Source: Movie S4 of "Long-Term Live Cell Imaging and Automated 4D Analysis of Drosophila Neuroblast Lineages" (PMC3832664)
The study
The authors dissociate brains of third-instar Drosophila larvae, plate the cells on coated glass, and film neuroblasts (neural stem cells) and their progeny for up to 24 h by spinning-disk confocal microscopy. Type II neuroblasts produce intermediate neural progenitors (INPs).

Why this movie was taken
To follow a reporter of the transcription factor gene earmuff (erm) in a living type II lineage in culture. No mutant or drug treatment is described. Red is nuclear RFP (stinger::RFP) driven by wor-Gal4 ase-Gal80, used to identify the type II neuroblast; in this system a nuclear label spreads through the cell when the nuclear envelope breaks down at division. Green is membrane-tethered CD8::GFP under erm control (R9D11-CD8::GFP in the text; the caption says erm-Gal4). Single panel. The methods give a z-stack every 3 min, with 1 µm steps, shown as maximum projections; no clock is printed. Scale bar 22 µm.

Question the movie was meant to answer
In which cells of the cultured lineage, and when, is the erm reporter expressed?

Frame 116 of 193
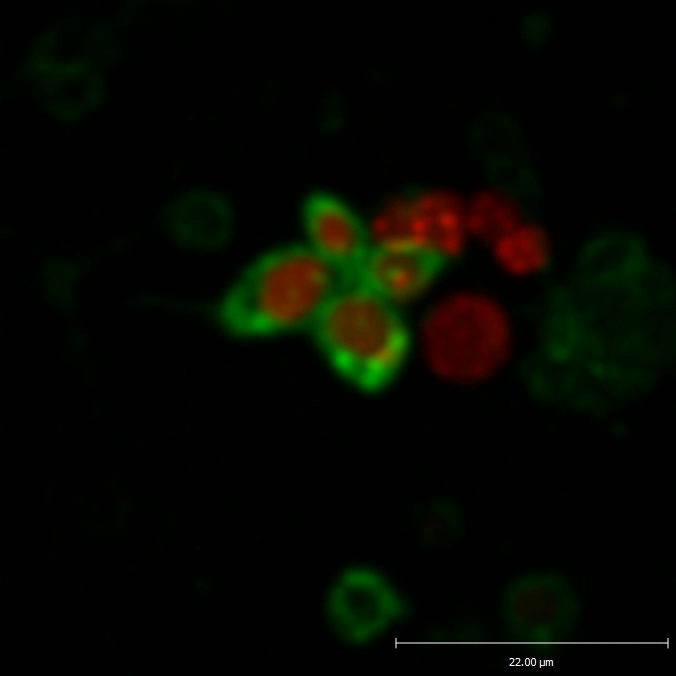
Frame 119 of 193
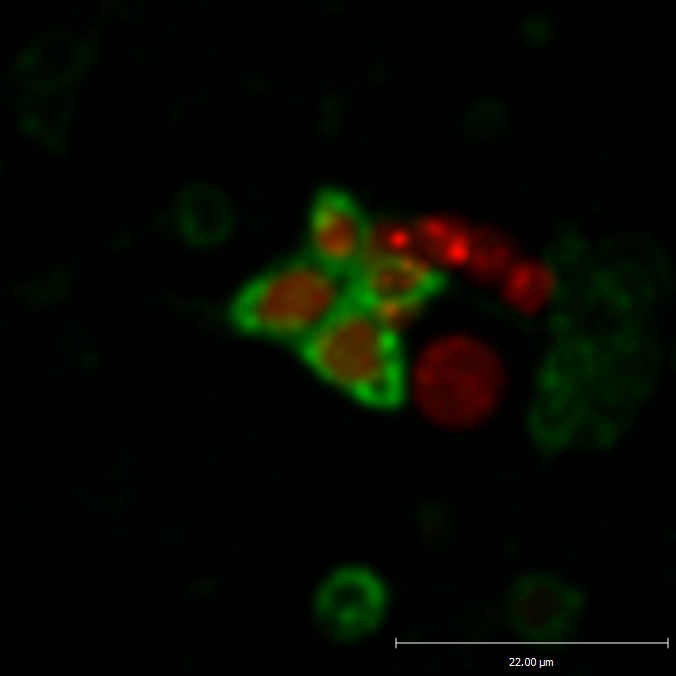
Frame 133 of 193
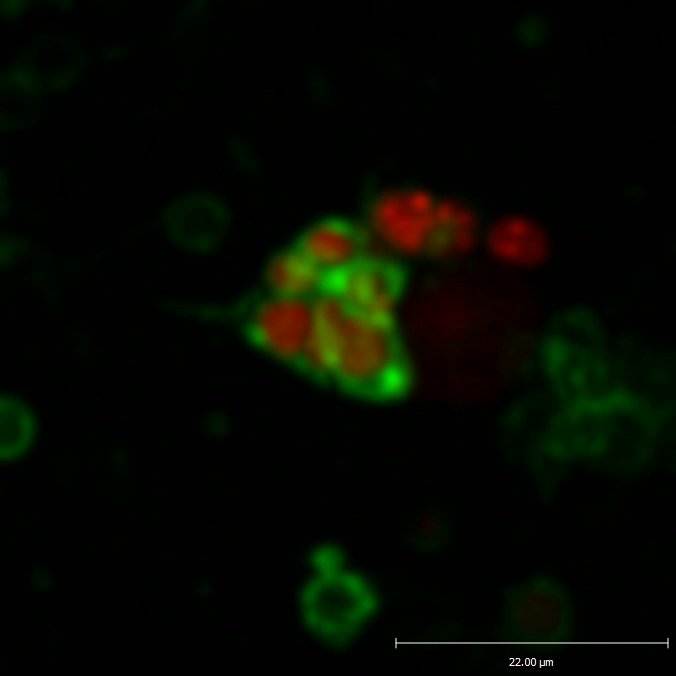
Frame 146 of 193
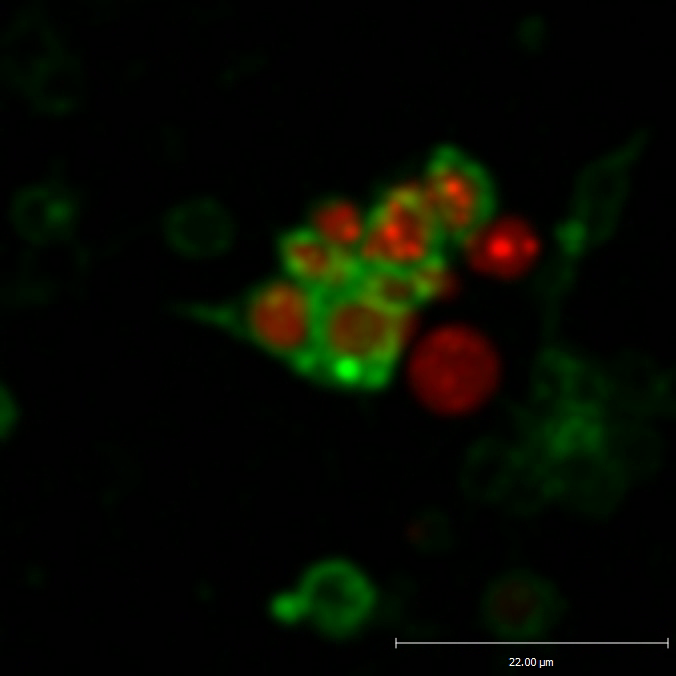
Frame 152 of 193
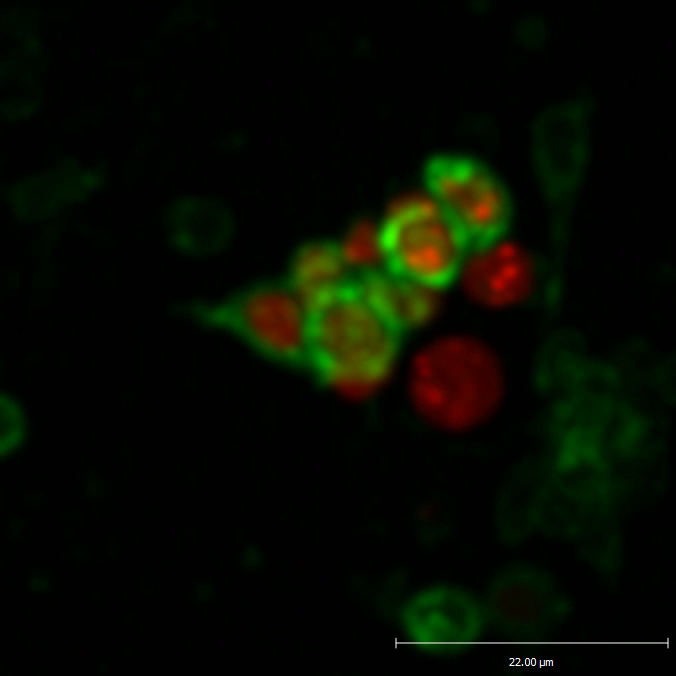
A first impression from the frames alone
One daughter divides on schedule as an INP, twice, with no visible erm reporter. Seen: the third daughter disperses its RFP and divides near 324-330 min with no CD8::GFP on its free side. The cell tracked as its INP does the same at 534-543 min (frames 179-182), again without GFP on its free side, while neighbours in the same view are well labelled. Known: erm is used as a mature-INP marker and its enhancer labels most mature INPs. Inference: the timer for the first INP division can run without activation of this enhancer fragment, or the reporter is variegated. This is the clearest dissociation of reporter from division in the lineage. Overlap leaves the second division's identity less secure than the first's.

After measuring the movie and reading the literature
A neural progenitor divides with no visible marker
In one filmed fly brain stem-cell family, one early daughter divided at about the same age as its two older sisters, and a cell traced as its descendant divided again about 3.5 hours later, with none of the usual green marker visible on the surfaces that could be seen.

Not tested, and not testable here: the z-stacks, Erm protein, or a second copy of the reporter. The cause is therefore open. The count is one branch of the three oldest daughters, in one lineage.

Type II neuroblasts bud small daughters that mature for some hours, switch on erm, and divide as intermediate neural progenitors (INPs). The paper uses this movie to show that rule, marking the first two daughters in Figure 2G, which ends at 4:03. The third, D3, is not discussed.

D3 was followed from birth at frames 38-39. It disperses its nuclear RFP at 109-110 and gives two nuclei at 111-112, aged 3.5 h against about 3.7-3.9 h for D1 and D2. On its exposed side green is mostly 0-4 during frames 100-106, like the unlabelled neuroblast, with a few rays of 6-12 at 103 and 105; D1 and D2 had 18-29 and 13-73 before dividing. The mitosis itself is mostly hidden, so the first event rests on the preceding flank.

The second division is the stronger evidence for missing GFP, although its identity is less secure, as the first reader said. Two nuclei overlap at the lower edge from 111. The one in bright green divides at 157-158; the other, red-edged from 149, is traceable to 178, disperses at 179-180 and is two nuclei by 183. Where uncovered, its green is 1-2 with RFP of 20-24, against a background of 1 and 17-74 in labelled mitotic sisters. Against this, less than half of the haze is green-free, the rest being under neighbours; flank rays at 155 and 176-178 are contaminated; a faint fringe is present at 179; and the daughters are covered after 182.

The observation stands for the visible surfaces. The interpretation is partly supported: visible R9D11 reporter did not precede these two divisions, but that the enhancer or erm was inactive is not shown. Since R9D11 is one of several erm fragments and is weaker than R9D10, a silent transgene is my preferred cause, by elimination and not by test. The nearest opened paper describes R9D11 turning on in late immature INPs; no dividing INP lacking it was found. Filming this reporter with tagged Erm and a constitutive membrane marker in many INPs would decide.

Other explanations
1. Genuine inactivity of this enhancer fragment, or of erm, in this INP: about 25%. For: the same pixels. Against: no direct test; fragment activity is not gene activity.
2. Weak GFP below display, or confined to covered surfaces: about 15%. For: D1 had only 17-22 in its first mitosis; faint fringe at frame 179; projections and 8-bit display. Against: clean boxes of 1-2 at 179-180.
3. Identity swap between 111 and 148, so the cell at 180 is not D3's descendant: about 7%. For: overlapping nuclei. Against: two nuclei remain a pair, the green one divides at 157-158 and the other stays red-edged.
4. D3 was not an INP (GMC-like): about 2%. Against: traced descendant divides again. Unequal daughter size was not measured.
5. Channel shift or timing artefact: about 1%. Red overhangs green by about 10-15 px at frame 80; the green-free area at 180 is larger, roughly 40 x 60 px.

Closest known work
Nearest opened: PMC4221738. R9D11-CD4-tdTomato turns on in Ase+ immature INPs, strengthens as INPs mature, and is similar to R9D11-mCD8-GFP. Same enhancer and stage; fixed tissue, and no reporter-negative dividing INP in the passages read. Left as new: one traced living branch that divides twice without visible R9D11 reporter.
PMC8567707 (opened): several erm enhancers; R9D11 weaker than R9D10 in type II lineages; erm loss causes dedifferentiation. No single-cell lineage in the passages read.
PMC3832664 (source, opened): same movie, states only the rule.
PMC3944433 (opened): passage found lists the 9D11-Gal4 stock only.
PMC6645715 (opened): erm-Gal4 used to purify INPs; passage does not discuss missed cells.
PMC12055003 (opened): no match for R9D11.
Others seen only as search results. Zhu et al. 2011, cited for R9D11-mCD8-GFP, was not opened and could describe unlabelled INPs.

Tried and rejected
Frame 110 green bulge as D3's own membrane: cannot be separated from INP2's cytoplasm, so not scored either way. Whole-haze averages: contaminated by neighbours. A frame 180 box that caught a green corner (mean 6.6, 95th percentile 34, maximum 75) was replaced by a smaller clean box (median 1). The frame 181 box had almost no red (4) and is not used. Daughter sizes at the second division: one nucleus overlaps INP2. Inheritance by both daughters: a red-only nucleus near GMC2 at 145-148 may be D3's GMC but was not traced, so the claim was dropped.

